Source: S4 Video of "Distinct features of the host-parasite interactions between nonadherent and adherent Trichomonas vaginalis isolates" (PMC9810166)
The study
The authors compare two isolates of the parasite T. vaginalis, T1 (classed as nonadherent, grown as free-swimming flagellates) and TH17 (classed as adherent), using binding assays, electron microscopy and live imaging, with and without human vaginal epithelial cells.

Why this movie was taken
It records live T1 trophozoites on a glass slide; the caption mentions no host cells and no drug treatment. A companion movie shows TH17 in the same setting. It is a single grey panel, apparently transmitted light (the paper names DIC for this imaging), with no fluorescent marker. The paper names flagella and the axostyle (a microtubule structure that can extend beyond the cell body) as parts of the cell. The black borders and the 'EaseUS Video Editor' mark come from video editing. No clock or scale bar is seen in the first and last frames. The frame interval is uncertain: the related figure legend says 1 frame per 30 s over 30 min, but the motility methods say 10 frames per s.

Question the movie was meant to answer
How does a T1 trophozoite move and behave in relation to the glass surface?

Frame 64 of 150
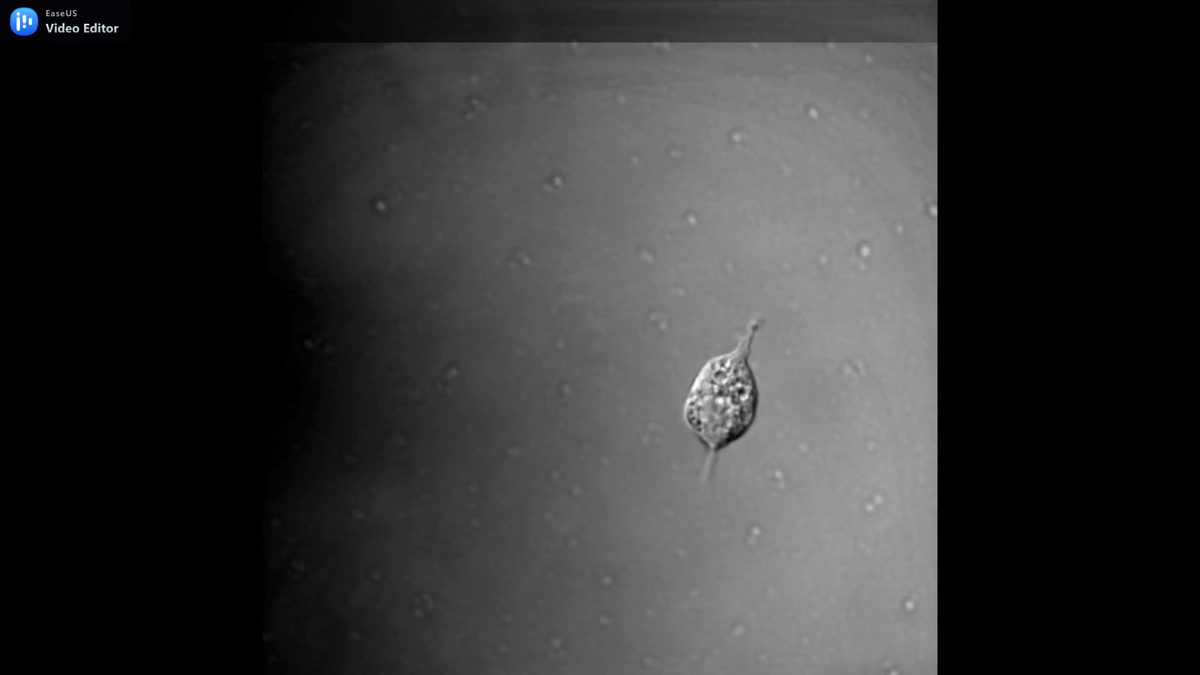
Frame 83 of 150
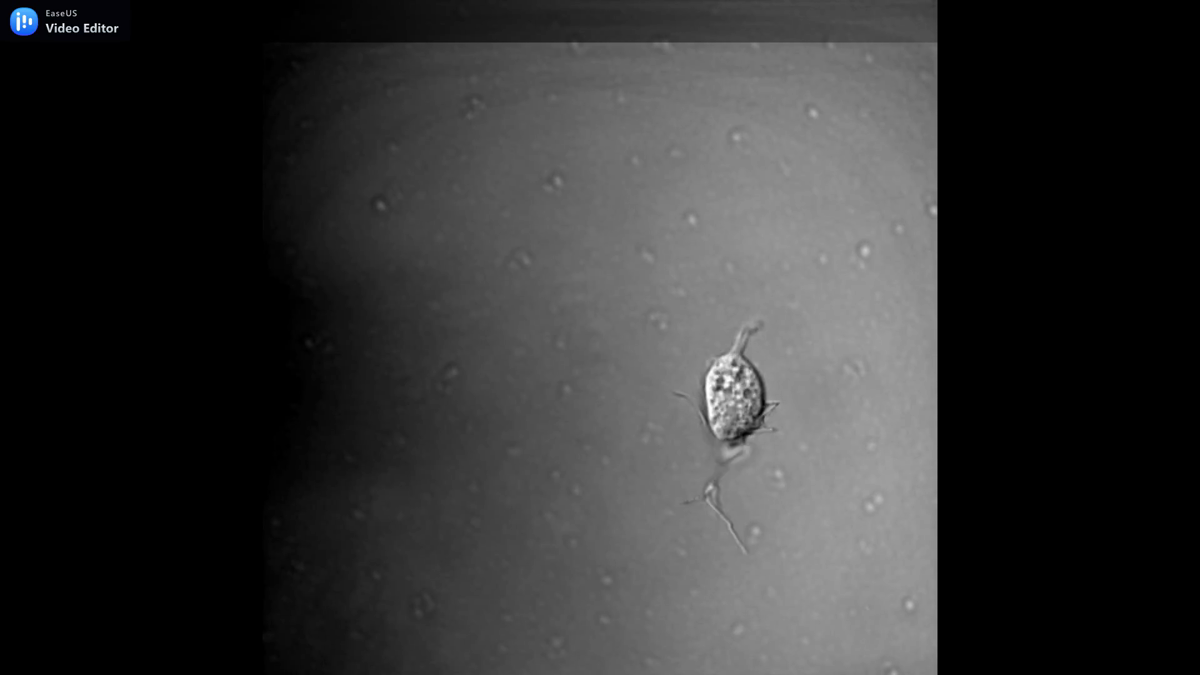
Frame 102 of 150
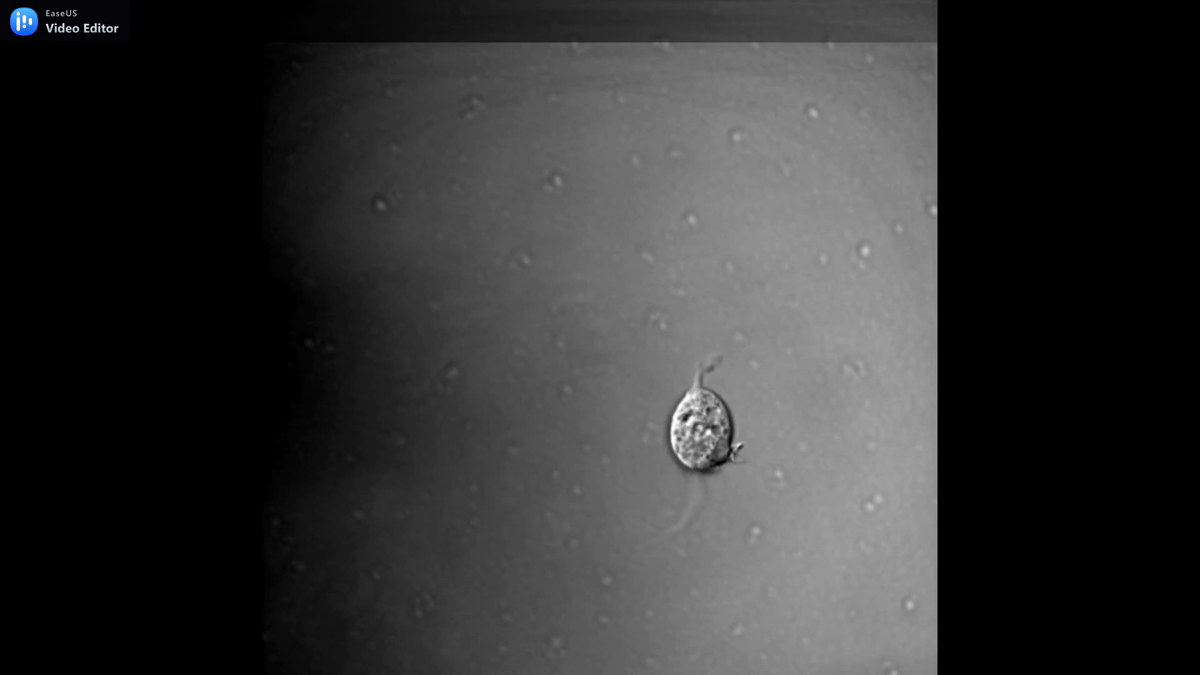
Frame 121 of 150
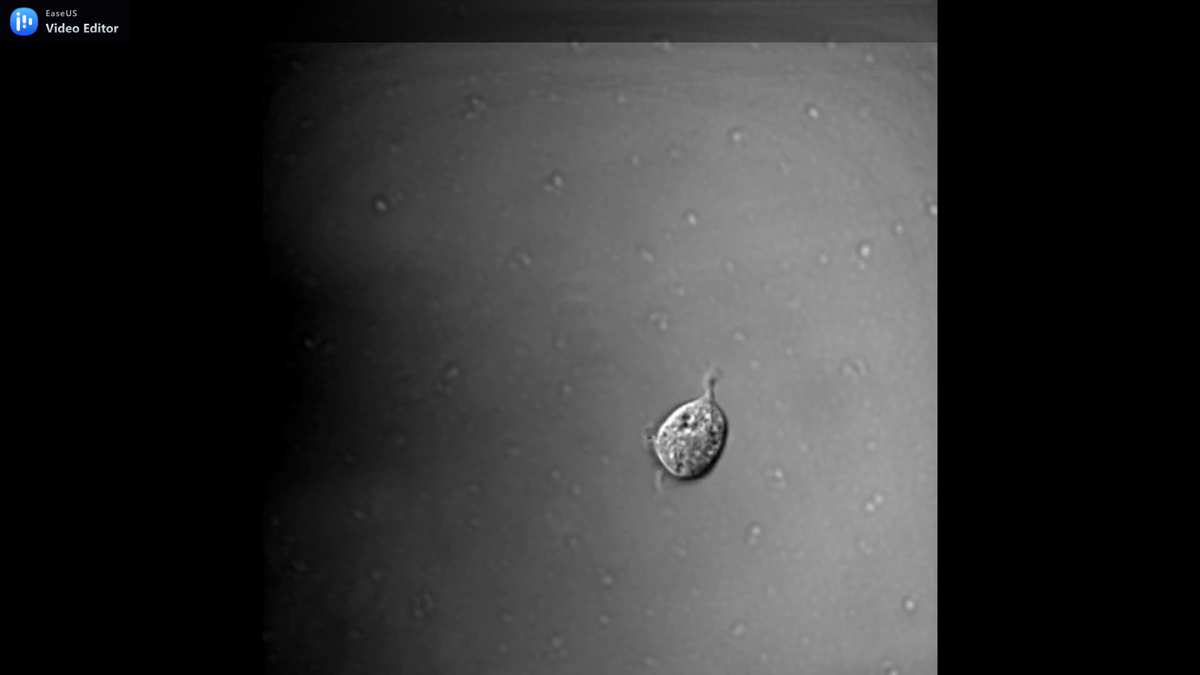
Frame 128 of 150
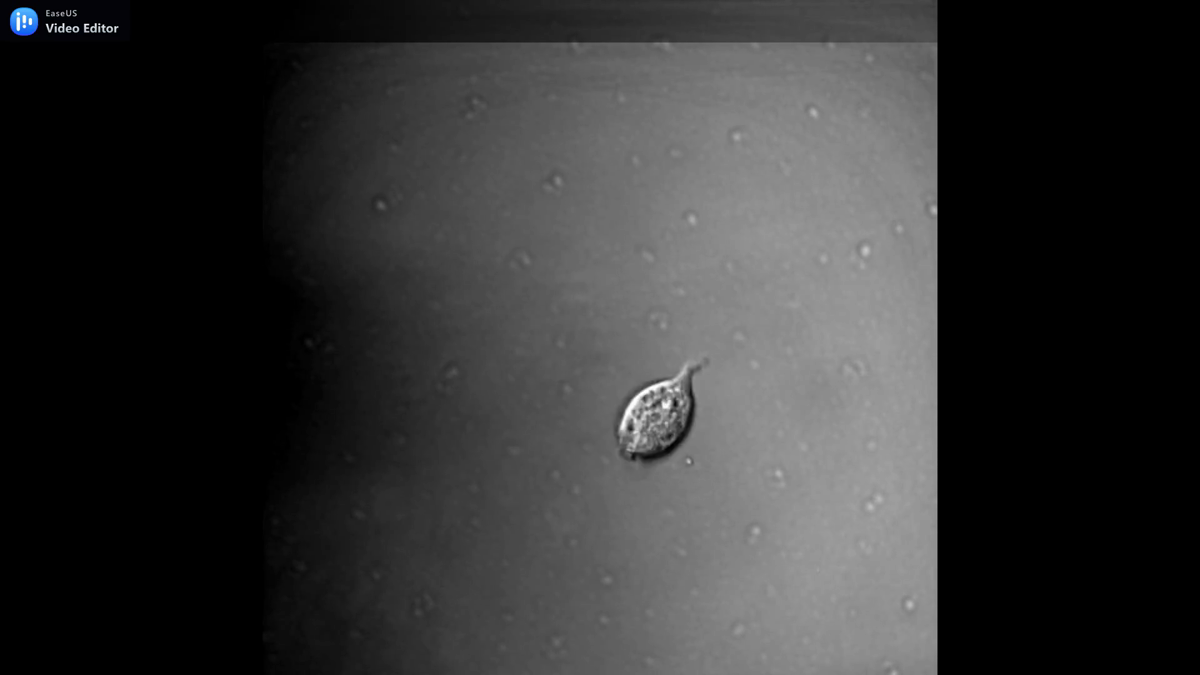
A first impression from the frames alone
A row of short, sometimes forked spikes appears partway through the movie and then keeps recurring. Seen: the flank outline looks essentially smooth at frame 64. A small bump shows at 69-73, then spikes at 77, and points recur in many in-focus views until 137, on one flank and then the other as the cell rolls. Inference: rolling alone could bring a hidden row into view, but the cell already showed many faces in frames 1-64 without a clear row. This makes new growth, or opening of a folded edge, worth considering. Candidates are filopodia or cytonemes, crests or a loosened edge of the undulating membrane, or snagged material. If they grew, they did so during the second hold on glass, which would make contact-induced protrusion in a nonadherent isolate a possibility.

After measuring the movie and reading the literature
Short spikes come into view on a parasite
One swimming Trichomonas cell tethered to glass shows short spikes near its flagella in 25 of 25 sharp views midway through the movie; they appear just as the cell changes face, so the movie cannot show that they grew on contact.

The tests that would decide this finding, a three-dimensional view, a membrane marker and a known clock, cannot be run on this file, and everything below rests on one cell.

Trichomonas vaginalis carries four free flagella and a recurrent one that edges an undulating membrane. Here a T1 cell, from an isolate classed as nonadherent, is tethered to glass by its axostyle tip and swings about it. The first reader saw spikes appear near the flagellar end and asked whether contact made them grow.

The spikes are there. Once repeated frames are removed, the outline is smooth at 54-66, a bump shows at 69-72, and several points, some forked or hollow, show from 74. They are present in 25 of 25 distinct views to 114, and again at 129-132 and 137. They reach about 1-2 um beyond the body and lie about 2.3 um apart (estimated scale).

The onset is less secure. Only 1 of 43 earlier distinct views, frame 41, has spike-like points, and they are faint. That contrast favours a real change, but the flagellar end is blurred by tilt in many early views, and the vacuole pattern changes abruptly at 72-74, just as the row appears (match 0.32, against 0.48-0.72 over 54-66). A roll bringing an existing feature into profile is therefore my best reading (about 65%). Against it, the spikes stay visible through later changes of face, such as 104-106 (0.21). Growth or unfolding keeps about 20%; contact as its cause is untested.

The identity is open. Pointed projections beside the flagella fit the filopodia and cytonemes of Salas and colleagues, abundant in adherent strains and nearly absent on a poorly adherent one. But scalloped lines can join the spikes, spacing is fairly even, tooth angle does not follow the body axis (r=-0.15), and teeth lie nearer the image horizontal than the radial direction does. With a dotted flagellum in frame 1 and combed flagella in S5 and S6, an undulating-membrane edge, perhaps distorted by line scanning, stays likely at about 40%. My noise test for scanning was inconclusive.

Shorter points occur on at least one TH17 cell in S5, 1 of 4 movies opened. No second T1 cell could be tested. The paper labels protrusions on TH17 and does not mention T1 spikes in the passages read; its Fig 5A image appears to be frame 71, just before the row is obvious.

What remains is a modest, uncertain new case of a known kind, in one unlabelled cell.

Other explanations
ORIGIN. New growth, or opening of a folded edge, during the hold: about 20%. For: 1 of 43 against 25 of 25, smooth sharp flank at 54-66, single bump at 69-72 first. Against: the change takes one step between distinct views (72-74) and coincides with a change of face; points at 41. Contact as the cause is untested; no cell without contact is available. Undecided: about 15%. 
IDENTITY. (1) Filopodia-like protrusions: about 50%. (2) Edge of the undulating membrane or recurrent flagellum, plain or distorted by line scanning: about 40%. For: scalloped lines join spikes at 74 and 76; hollow triangles at 79, 81, 97, 107; a wavy loose edge lies on a front flank in 1 and 22; fairly even spacing; teeth nearer the image horizontal (median 4 deg, mean absolute 22 deg) than the radial direction (36 deg; Wilcoxon p=0.0009), no positive correlation of tooth angle with body axis (r=-0.15, n=41); dotted flagellum in frame 1; combs in S5 and S6. Against: tooth and radial directions correlate (rho 0.61), oblique spikes at 77 and 132, persistence over many views. The row/column noise test for scanning was inconclusive: S4 1.05-1.17, S6 1.31, S1 0.98, S5 and S7 0.76. (3) Snagged debris: about 8%; never seen to detach. (4) Anterior flagella for all spikes: about 2%; at 76 spikes and long flagella are seen together.

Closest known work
Nearest: PMC10270686 (opened, passages), Salas 2023: live and SEM filopodia and cytonemes, some branched, from the flagellar base and body, up to 4.6 um; more in adherent strains, almost none on poorly adherent G3 by SEM. Same place, shape and size range. What is left as new is one unlabelled live cell of the nonadherent isolate T1, and only if these are protrusions. 
PMC12500116 (opened, passages): filopodia and cytonemes at the flagellar base in axenic culture without host cells; no protrusions on G3; visibility depends on drying in FMV1. 
PMC8630684 (opened, passages): flagellar swellings rise after adhesion, a different structure. 
PMC10434240 (opened, passages): same T1/TH17 pair; T1 stays flagellate, low F-actin fraction; no such spikes in the passages read. 
PMC10758264, PMC10747464: search results only, not opened.

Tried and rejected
Growth speed: not measurable, the frame interval is unknown and frames repeat. Line-scan noise test: failed its own controls. Tip persistence in body coordinates: does not separate spikes from a beating edge. Tooth angle against body axis: r=-0.15, against body-fixed spikes, but flank shape varies. Automatic detector: also catches flagella and axostyle, so hits were sorted by eye. First crops missed most of the cell. Resampling and compression may sharpen fine forks.

